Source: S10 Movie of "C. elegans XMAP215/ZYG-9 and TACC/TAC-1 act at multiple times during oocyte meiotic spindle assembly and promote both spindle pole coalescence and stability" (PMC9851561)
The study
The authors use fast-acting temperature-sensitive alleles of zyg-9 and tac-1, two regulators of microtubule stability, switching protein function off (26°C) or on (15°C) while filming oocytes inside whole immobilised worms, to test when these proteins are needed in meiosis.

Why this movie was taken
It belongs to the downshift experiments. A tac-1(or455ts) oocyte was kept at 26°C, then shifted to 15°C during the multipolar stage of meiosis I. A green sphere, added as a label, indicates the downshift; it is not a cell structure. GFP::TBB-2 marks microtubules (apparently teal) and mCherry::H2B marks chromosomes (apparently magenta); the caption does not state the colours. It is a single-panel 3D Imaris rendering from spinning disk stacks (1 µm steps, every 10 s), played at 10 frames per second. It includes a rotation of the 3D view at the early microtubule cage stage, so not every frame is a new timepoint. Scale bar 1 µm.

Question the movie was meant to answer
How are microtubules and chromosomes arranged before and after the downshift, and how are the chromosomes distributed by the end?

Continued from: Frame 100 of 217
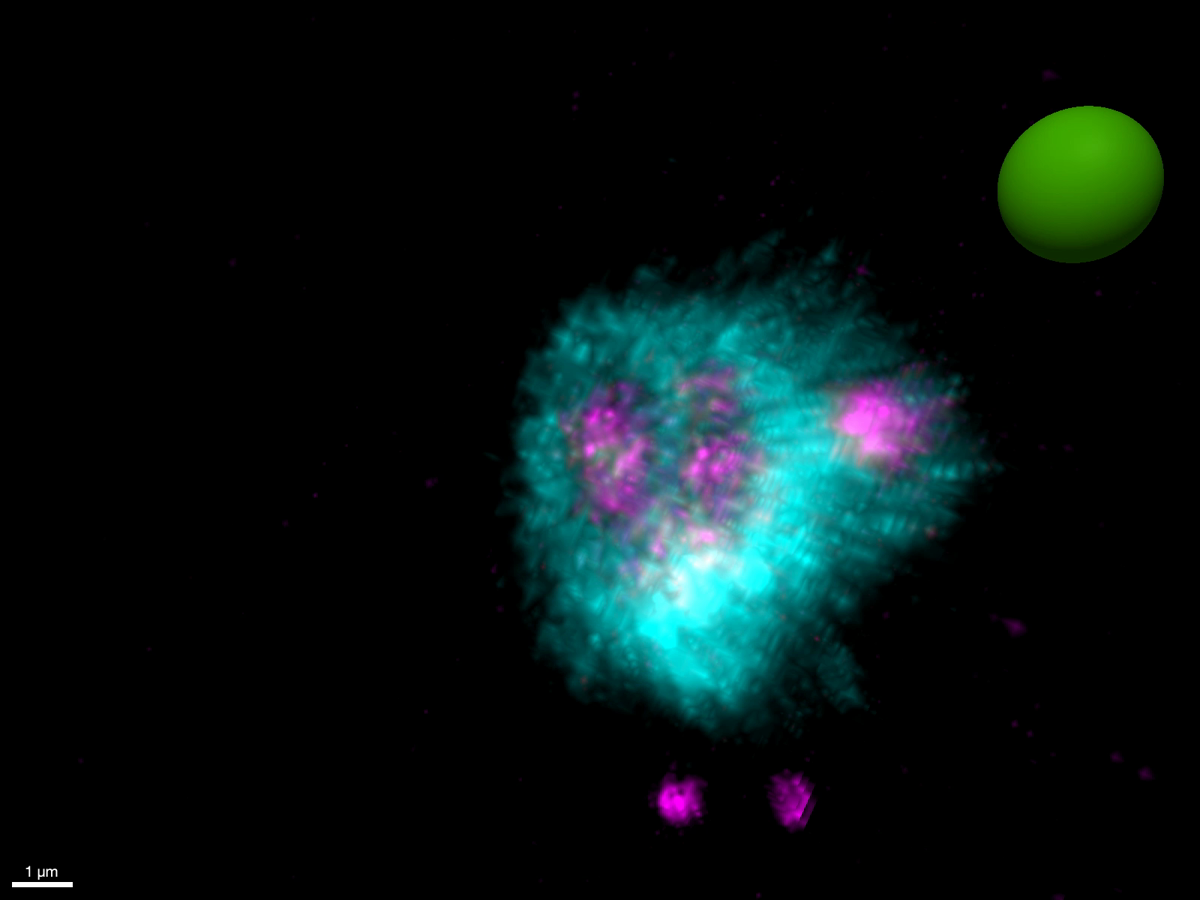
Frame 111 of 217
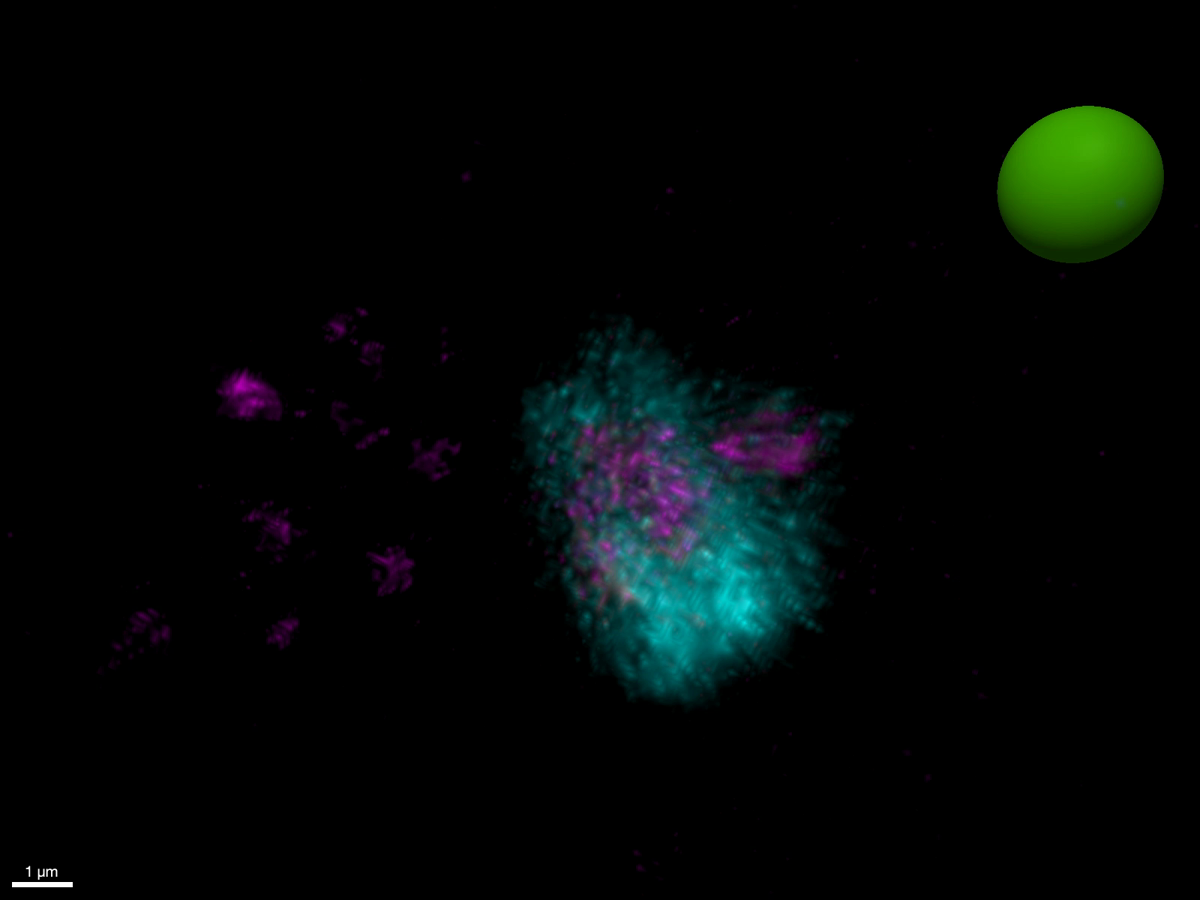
The oocyte still has no two-pole axis after TAC-1 reactivation, but its dense microtubules are becoming more distinct from its chromosomes. GFP::TBB-2, which overlapped H2B at the lower end, now peaks to one side of the main bivalent group and has stayed there for several timepoints, while the opposite end remains dim. Merging poles could produce one dominant site like this, but turning of the spindle could also uncover it, and both signals are fading, perhaps with depth or bleaching.

The flank bivalent remains separate, so restored TAC-1 has not visibly drawn it into line. The other H2B masses lose their individual outlines; overlap and blur are likelier than congression, and the flank bivalent's late lengthening may also be tilt. Spindle size again rises and falls between timepoints, so it does not show compaction.

Outside the spindle, more than six H2B spots now drift as a scattered group without associated microtubules. That number strengthens the case for neighbouring sperm nuclei rather than lost bivalents.

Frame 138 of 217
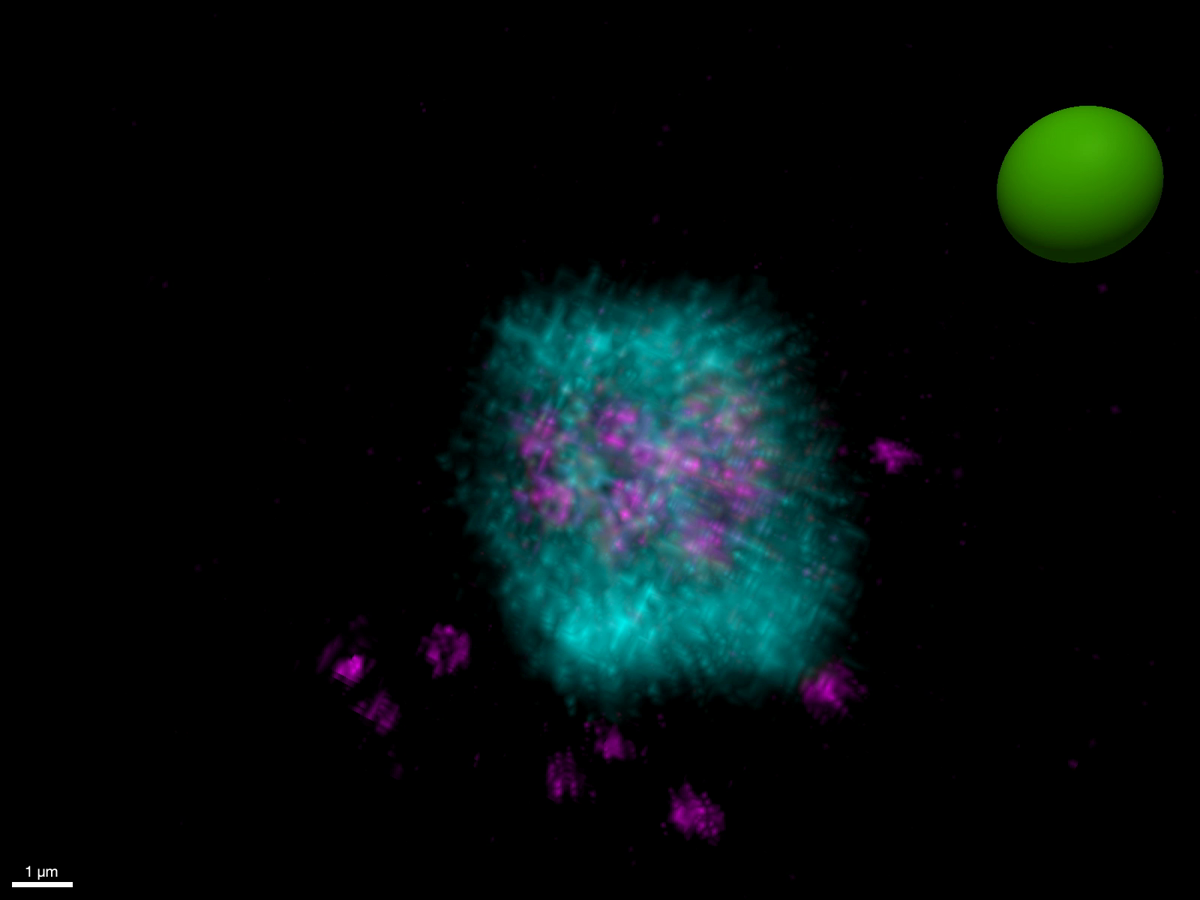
The oocyte now appears to have a two-sided spindle, the first layout since TAC-1 reactivation that looks like bipolar organisation. GFP::TBB-2 recovers at the dim upper end until it nearly matches the dense lower one, and from about halfway through the interval the bivalents lie as a band between these two regions. The band and both ends turn together by roughly a quarter of a right angle or more and stay in register, which makes a momentary tilt less likely and weakens my suggestion that the lower site was one dominant merged pole.

The flank bivalent first extends outward, then closes up with the group, ending in a band about 4 µm wide and 2.5 µm deep. H2B resolves into several masses there, so this is congression into a loose band rather than a tight plate. Restored TAC-1, with ZYG-9, probably keeps coalescing poles from splitting again: in other work, removing either protein makes oocyte poles fall apart (PMC9757581). Both ends remain broad, and no homologs have separated.

The outlying H2B spots shift as a group from beside the spindle to mostly below it, which further supports sperm nuclei rather than lost bivalents.

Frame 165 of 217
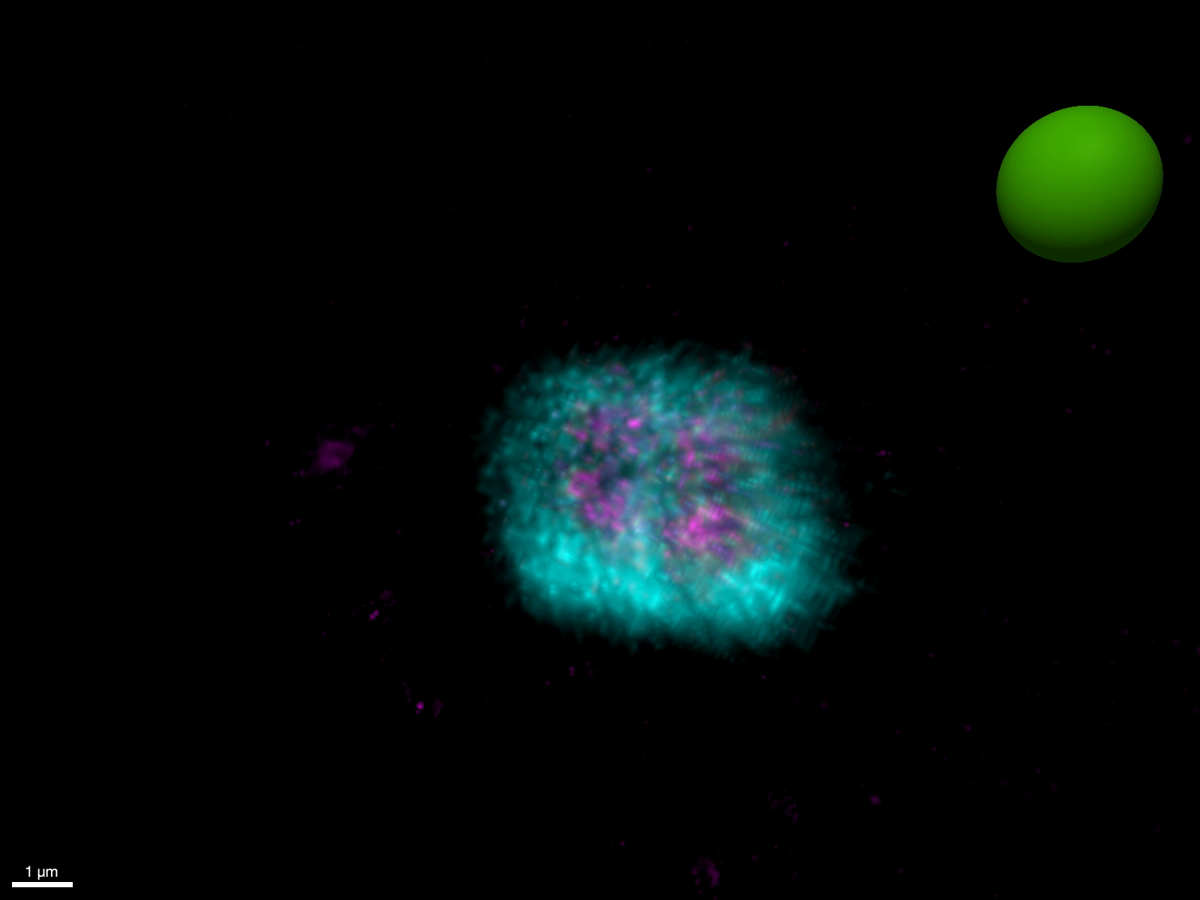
The oocyte holds its bivalents side by side across a two-ended spindle and shortens that spindle, as wild-type oocytes do before anaphase. Early in the interval the H2B band resolves into two groups about 2 µm apart with GFP::TBB-2 running between them toward both ends. The gap does not widen and lies across the spindle, so the groups are probably not separated homologs but bivalents on either side of a central bundle of microtubules. That keeps my reading of congression between two poles, though still without a tight plate.

The distance between the spindle's two ends falls steadily from roughly 7 to 5 µm over about four and a half minutes while its width hardly changes. This directional shortening persists timepoint after timepoint, unlike the earlier one-frame drops, so it probably reflects meiotic progression after TAC-1 reactivation more than tilt. Late in the interval each group resolves into two lobes stacked along the pole-to-pole direction, their spacing growing from about 1 to 1.4 µm. That is how homologs of properly oriented bivalents would begin to part, but the lobes are not yet clearly separate.

The lower end stays denser than the upper. One outlying H2B spot comes to overlap it for several timepoints, possibly only in projection.

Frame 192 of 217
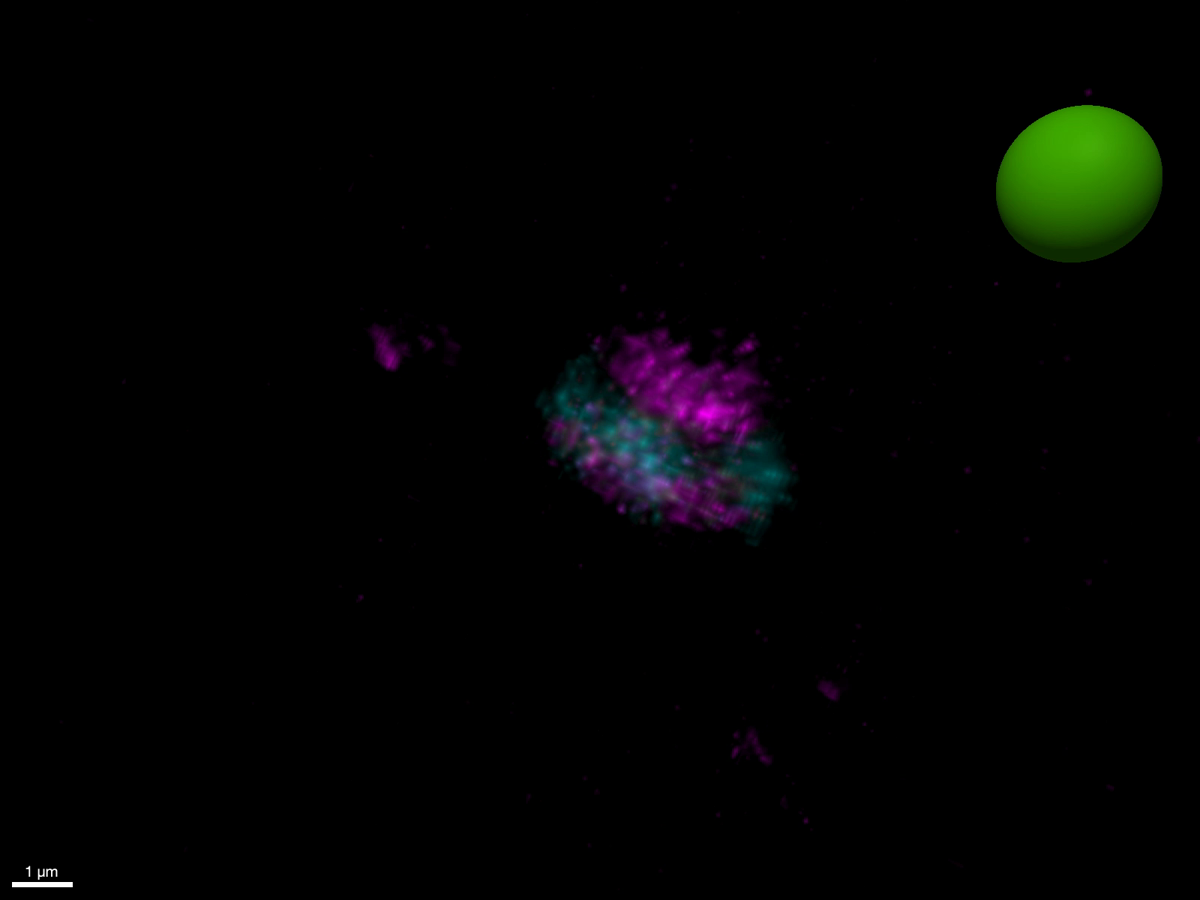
The oocyte enters anaphase I, separating homologs as it dismantles its spindle poles. The whole spindle turns by about 25° and keeps shortening, and each of the two side-by-side bivalent groups splits along the pole-to-pole axis: the two upper lobes join into one H2B band and the two lower lobes into another, each about 3 µm long. That layout favours segregation over bivalents left in separate groups, because both groups contribute to both sets.

GFP::TBB-2 is lost first and most completely outside the bands. The dense lower pole region fades almost to nothing, the upper band emerges clear of microtubules, and what remains lies between the bands and at both ends of the gap. H2B brightness hardly changes at its peak while GFP::TBB-2 falls about tenfold, so bleaching or depth alone is unlikely. In other work, oocyte poles disassemble in the same way around anaphase onset, leaving a central spindle between the chromosomes (PMC5684144). The bands stay about 1.5 µm apart, so elongation is not yet evident. TAC-1 reactivated at the multipolar stage probably helped produce this bipolar separation, but individual homologs cannot be counted, leaving equal segregation unproven.

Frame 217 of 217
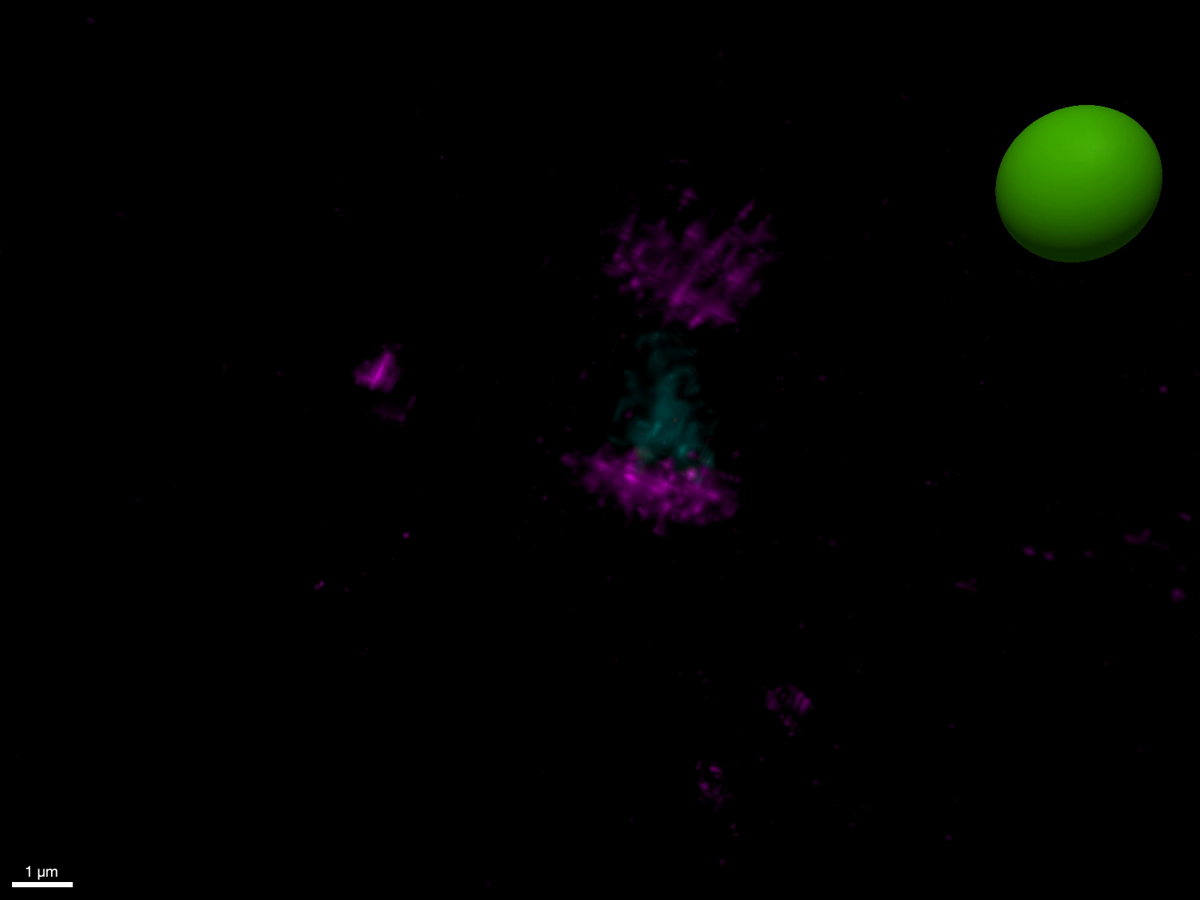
The oocyte carries on with anaphase I, moving two chromosome sets apart along a single axis. Their centres stay about 1.5 µm apart for the first few timepoints, then separate to about 3.5 µm in under four minutes, at roughly 0.5 µm per minute, and are still moving at the last timepoint. This sustained widening supplies the elongation missing from my last note and makes unmerged bivalent groups very unlikely.

GFP::TBB-2 leaves the flanks and narrows to a faint column little more than 1 µm wide, confined between the sets and densest near the lower one. In other work, microtubules between separating chromosomes push them apart in *C. elegans* oocytes (PMC5684144); that probably happens here. The narrowing may reflect depolymerisation and bundling, or polar-body constriction, but the cortex is not visible.

No H2B lags between the sets, which look similar in extent. The outcome fits rescue by TAC-1 restored at the multipolar stage despite a disordered start, although equal homolog numbers remain uncounted, and two masses alone are not proof, since some oocytes lacking ZYG-9 also segregate into two (PMC7328010). The persistent side H2B spot lacks microtubules and is probably a separate nucleus.

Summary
A *C. elegans* oocyte builds its meiosis I spindle without centrosomes: microtubules enclose six bivalents, gather into poles, and separate homologs. With TAC-1 inactive, the oocyte showed an uneven microtubule cage around scattered bivalents (frames 1–49, one timepoint in a full turn of the view). Real time resumed at frame 50. Microtubules increased and bundled among the bivalents (56–66), formed a compact three-cornered array (67–79), then drew out toward two ends just before the marked downshift (frame 85, about 6 min after the cage view).

Afterward the spindle stayed irregular, with one bivalent isolated on a flank (frames 99–111; about 2–4 min after the downshift, at 10 s per frame). The flank bivalent closed up with the others into a loose band between two microtubule ends (by frame 138, about 9 min), and the spindle then shortened from about 7 to 5 µm (by frame 165, about 13 min). Pole microtubules disappeared as H2B resolved into two parallel bands (by frame 192, about 18 min). By frame 217 (about 22 min), the bands were about 3.5 µm apart and still separating, with a narrow microtubule column between them. Restored TAC-1, with ZYG-9, probably kept coalescing poles from splitting, as their removal makes oocyte poles fall apart in other work (PMC9757581), but no unshifted oocyte is shown here for comparison.

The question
Largely answered. Before the downshift, microtubules form an uneven cage with faint strands inside it (frames 1–49), then dense bundles among unaligned bivalents in a multipolar array (56–85). Immediately afterward the spindle remains broad and asymmetric, with bivalents scattered through it (85–111). A two-ended spindle with the bivalents between its ends appears by frame 138 and shortens along that axis, but its ends stay broad and no pole marker is present.

The ending is clear: two H2B sets of similar extent lie on opposite sides of a central microtubule column, with no chromatin visible between them (192–217). In the study's unshifted zyg-9(or1984ts) oocyte, by contrast, the spindle stays multi-lobed and the chromosomes end in unequal masses. Bipolar segregation here is therefore consistent with rescue by TAC-1 restored at the multipolar stage. It is one oocyte, some oocytes lacking ZYG-9 still make two masses (PMC7328010), and individual homologs cannot be counted, so rescue and equal numbers are not proven by this movie alone.

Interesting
1. The oocyte compacted its microtubules, and began to draw them out toward two ends, while TAC-1 was still inactive (frames 66–85). Motors and crosslinkers may gather bundles without TAC-1, which would then matter more for keeping poles together. Moderate confidence, because tilt affects apparent size. Test: measure 3D spindle volume in unshifted mutants, with and without motor depletion.

2. One bivalent stayed on the flank with its own microtubules (frames 95–121), like the small spindle-like structures around single bivalents reported after ZYG-9 knockdown (PMC7328010), then closed up with the group, and no chromatin visibly lagged later. The oocyte may recapture misplaced bivalents once TAC-1 returns. Low to moderate confidence, because its identity was lost when it merged. Test: track individually marked chromosomes with a pole marker, and vary the time of the downshift.

3. The separating sets stayed about 1.5 µm apart while pole microtubules vanished (frames 165–195), then moved apart at roughly 0.5 µm per minute with microtubules only between them (195–217). Central microtubules may push the sets apart, as reported in wild-type oocytes (PMC5684144). High confidence in the sequence, low in the mechanism. Test: cut or photobleach the central microtubules and measure separation speed.

